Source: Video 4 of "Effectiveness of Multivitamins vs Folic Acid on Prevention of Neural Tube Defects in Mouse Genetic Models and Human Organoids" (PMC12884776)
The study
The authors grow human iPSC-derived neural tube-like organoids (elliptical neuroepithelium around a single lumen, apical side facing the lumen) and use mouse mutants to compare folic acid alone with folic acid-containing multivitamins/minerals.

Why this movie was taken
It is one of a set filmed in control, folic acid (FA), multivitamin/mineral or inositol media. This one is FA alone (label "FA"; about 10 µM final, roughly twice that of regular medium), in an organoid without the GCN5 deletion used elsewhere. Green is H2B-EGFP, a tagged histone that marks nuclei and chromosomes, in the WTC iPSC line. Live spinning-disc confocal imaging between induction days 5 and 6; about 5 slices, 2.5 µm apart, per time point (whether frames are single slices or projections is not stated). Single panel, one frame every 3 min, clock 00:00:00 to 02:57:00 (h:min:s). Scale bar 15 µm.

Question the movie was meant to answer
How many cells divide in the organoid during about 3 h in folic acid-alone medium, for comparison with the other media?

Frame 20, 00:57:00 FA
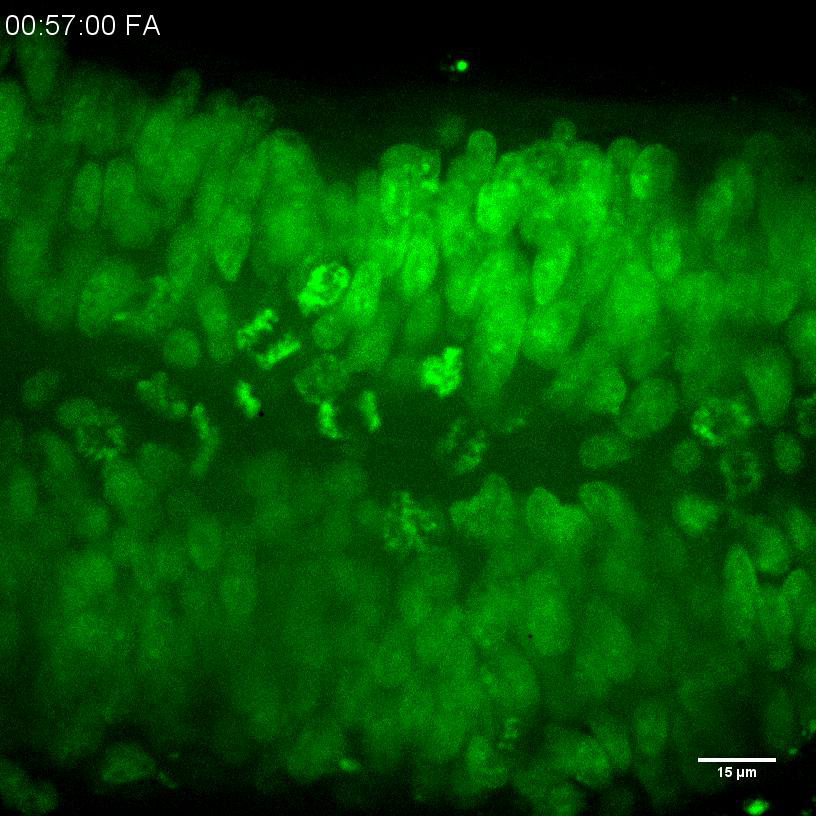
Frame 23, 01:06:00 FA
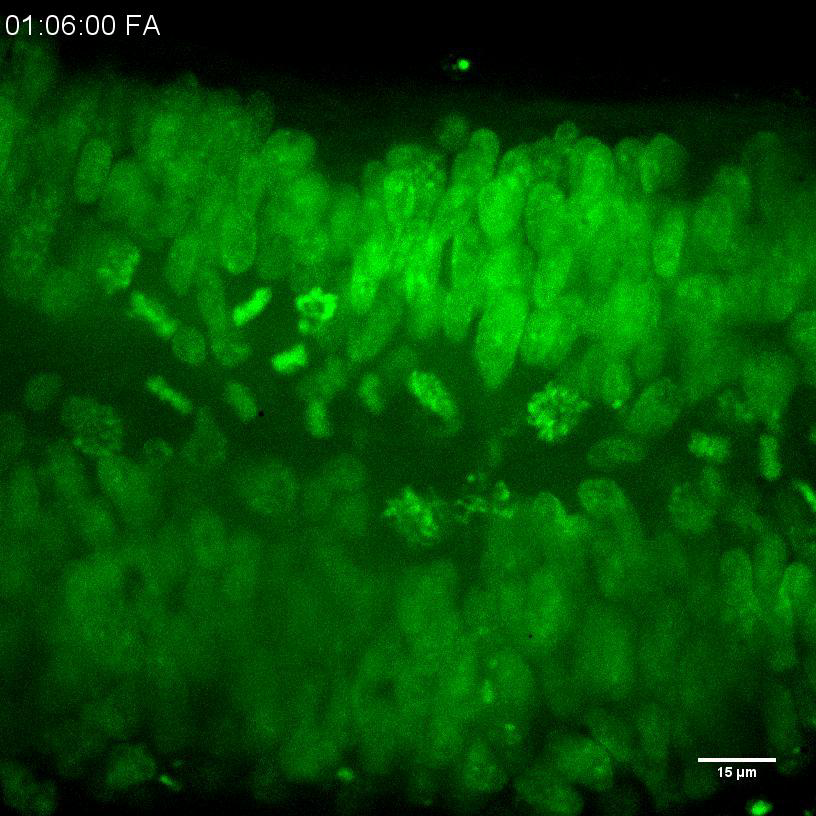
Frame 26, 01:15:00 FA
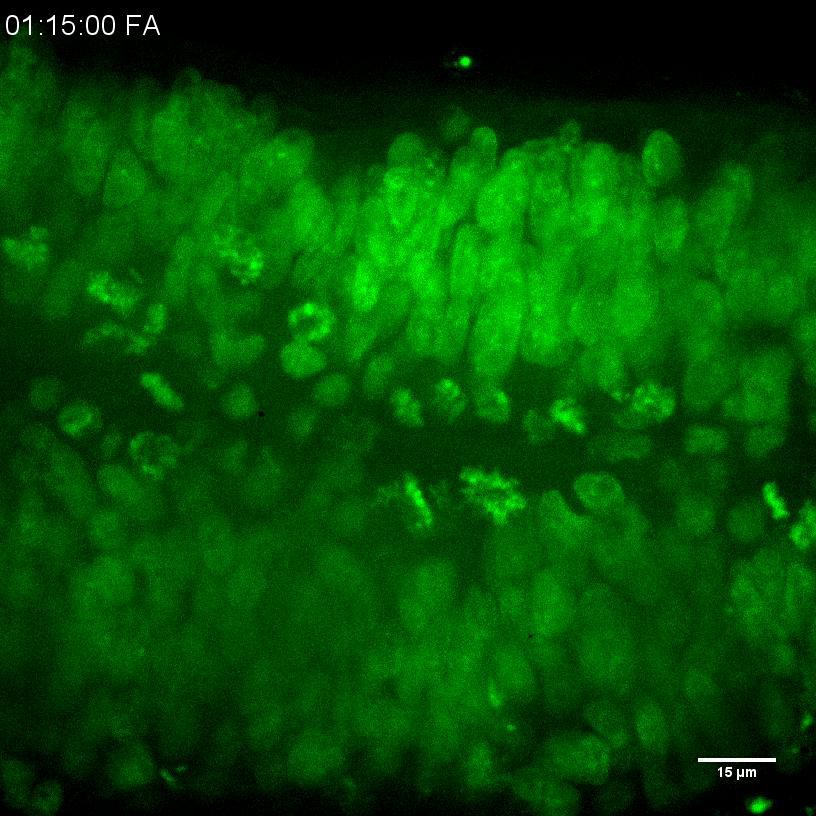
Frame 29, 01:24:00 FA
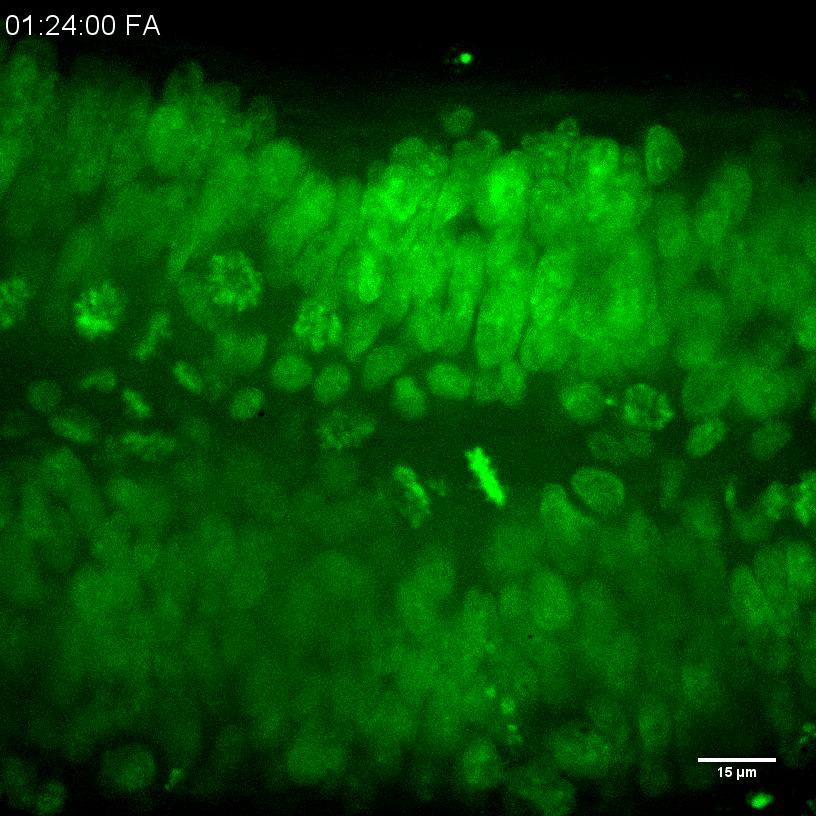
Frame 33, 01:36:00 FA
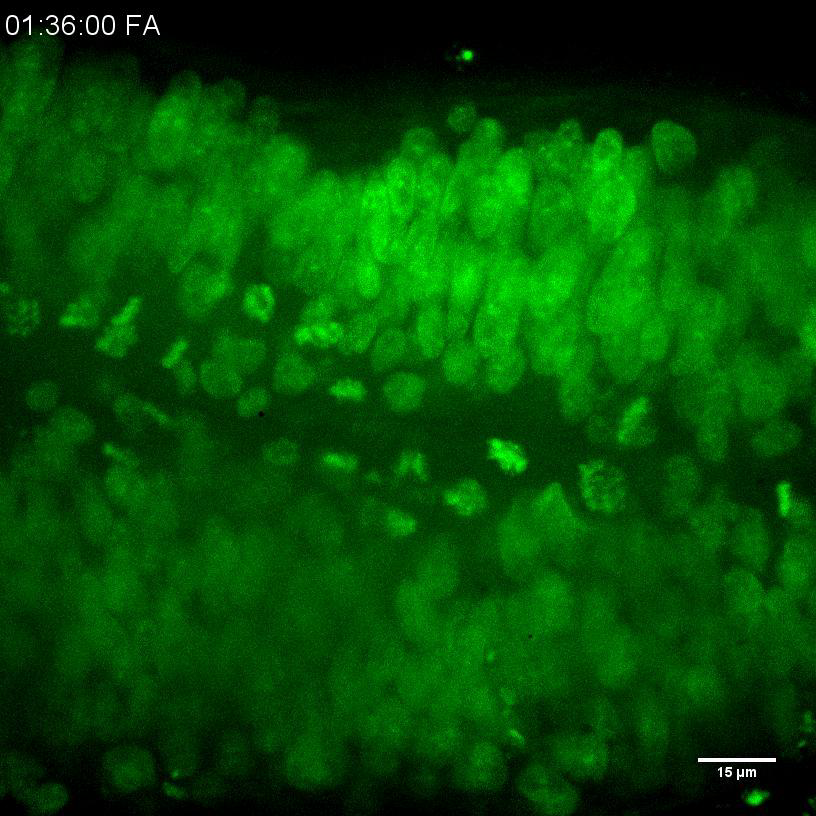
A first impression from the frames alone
A progenitor stays condensed for up to about an hour, then a single round nucleus occupies its site with no sister sets seen. Seen: a chromosome ring is clear from 00:54, is still present at 01:24, flattens at 01:36, looks looser at 01:39 and is a bright bar at 01:51-01:54. By 02:00-02:06 a bright, mottled, rounded nucleus lies at the site. No sister pair is visible in the sampled frames. This extends the roughly 40 min wait in the summary. Known: most cells in this movie pass from plate to separated sets within 6-27 min, and a chronically unsatisfied checkpoint can end in slippage without segregation. Inference: slippage to a tetraploid nucleus, a monopolar spindle (which also gives a persistent ring), or a division along the optical axis with one sister outside the slices. Continuity through 01:39-01:51 is uncertain.

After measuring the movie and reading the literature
One slow cell division, probably finished, not skipped
One neural progenitor kept its chromosomes condensed for about an hour, longer than the nine neighbours timed, but the "single nucleus" said to replace it is mostly a neighbouring cell's daughter nucleus overlapping it, and two small chromatin bodies then appear, so it more likely divided late than skipped division.

What cannot be settled comes first. The movie has no separate z-slices, no spindle marker and no unsaturated signal, so the cell's DNA content, and the identity of the two bodies seen at its end, cannot be tested.

Neural progenitors condense their chromosomes near the lumen and usually separate them within about half an hour. One cell in the upper wall did not. Condensed chromatin is present there in every frame from 54 to 114 min, as a ring, then looser, then as a bar. It is the longest of 10 cells timed by eye: eight took about 15-39 min and the neighbour about 48-51 min. The cells were chosen for visibility. Continuity is likely rather than proven, since texture dips at 99 min and nuclei overlap.

The reported ending does not hold. The round nucleus at 117-126 min is mainly the neighbour's lower daughter, whose edge moves smoothly up into the site and whose left part is as smooth as the same daughter earlier. The ring cell's chromatin overlies its right side. At 129-135 min two small textured bodies lie 6-8 µm apart. The lower is above the interphase 95th percentile in all three frames, at a site that was smooth just before; the upper is above it in two of three. Against this, they differ in brightness, are much weaker than a known early sister pair, and the blob test also hits interphase nuclei. A late division of this one cell is therefore about 60% likely. Slippage to a tetraploid nucleus, shown in 0 cells, is about 8%; division along the viewing axis about 15%; two cells joined by overlap about 12%.

Why it was slow is untested. One cell in 1 of 4 other movies opened, in multivitamin medium, was condensed about 66 min; the other three were not hand-timed. The source's Fig. 5c already plots metaphases of up to about 66 min in control and multivitamin organoids and 42 min in FA, though the passages read do not discuss them. Folate is therefore not a needed cause. The medium contains the Hedgehog agonist SAG, which prolongs mitosis in human organoids and iPSCs (PMC12179144), and crowding disturbs mitosis in mouse radial glia (PMC13482099); neither was tested here.

What remains new is the history of one slow cell, an ordinary member of a tail already plotted. The original z-slices from 99 to 147 min would decide it.

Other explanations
1) Slippage without segregation: about 8%, 0 cells shown. Its evidence, one round nucleus, is explained by the neighbour's daughter. Not excluded: ploidy cannot be measured.
2) Division along or near the optical axis at about f39-40, one or both sets hidden: about 15%. For: the bar goes between f39 and f40, and only about 5 slices were taken. Against: condensed fragments in f40-46.
3) Two mitotic cells joined by overlap in f29-36: about 12%. For: texture low at f34 and a smooth nucleus appears at (310,313). Against: condensed material in each frame; the bar at 111-114 min is too condensed to be that nucleus's sister.
4) Monopolar or multipolar spindle, or death: about 5%. A ring fits; the flat bar at f37-39 and lack of lasting debris do not.
Cause of slowness, untested: crowding, Hedgehog agonist, light, chance. Folate as the sole cause is not favoured (1 similar multivitamin cell; Fig. 5c).

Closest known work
Nearest, opened in passages: PMC12884776 (source) plots hour-long metaphases in the same organoids; left as new is only the frame-by-frame history of 1 cell. PMC5110243 (opened, passages): human organoid apical progenitors read by chromosomes, about 5 min longer prometaphase-metaphase than chimpanzee, with plate orientation tracked; same approach, means rather than a slow single cell. PMC12179144 (opened, passages): SAG prolongs mitosis and increases spindle rotation in organoid radial glia and human iPSCs; SAG is in this medium too, but no SAG-free comparison exists here. PMC13482099 (opened, passages): crowding promotes chromosome mis-segregation in mouse radial glia; not an hour-long delay. PMC3814721 and PMC8456695 (abstract only): mitotic delay after loss of centrosomal or augmin proteins; genetic.

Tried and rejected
Automatic texture tracking in five movies: failed its positive control, broke the ring cell's track. Summed H2B before and after: falls from about 165,000 to 45,000 as neighbours, focus and saturation change, unusable for ploidy. Blob count at f44-46: about 1.3 hits per interphase window, used only for positions. Local texture of the final bodies: only moderately above interphase, and upper body not at f46. Artefacts: no repeated frames, no strong bleaching.

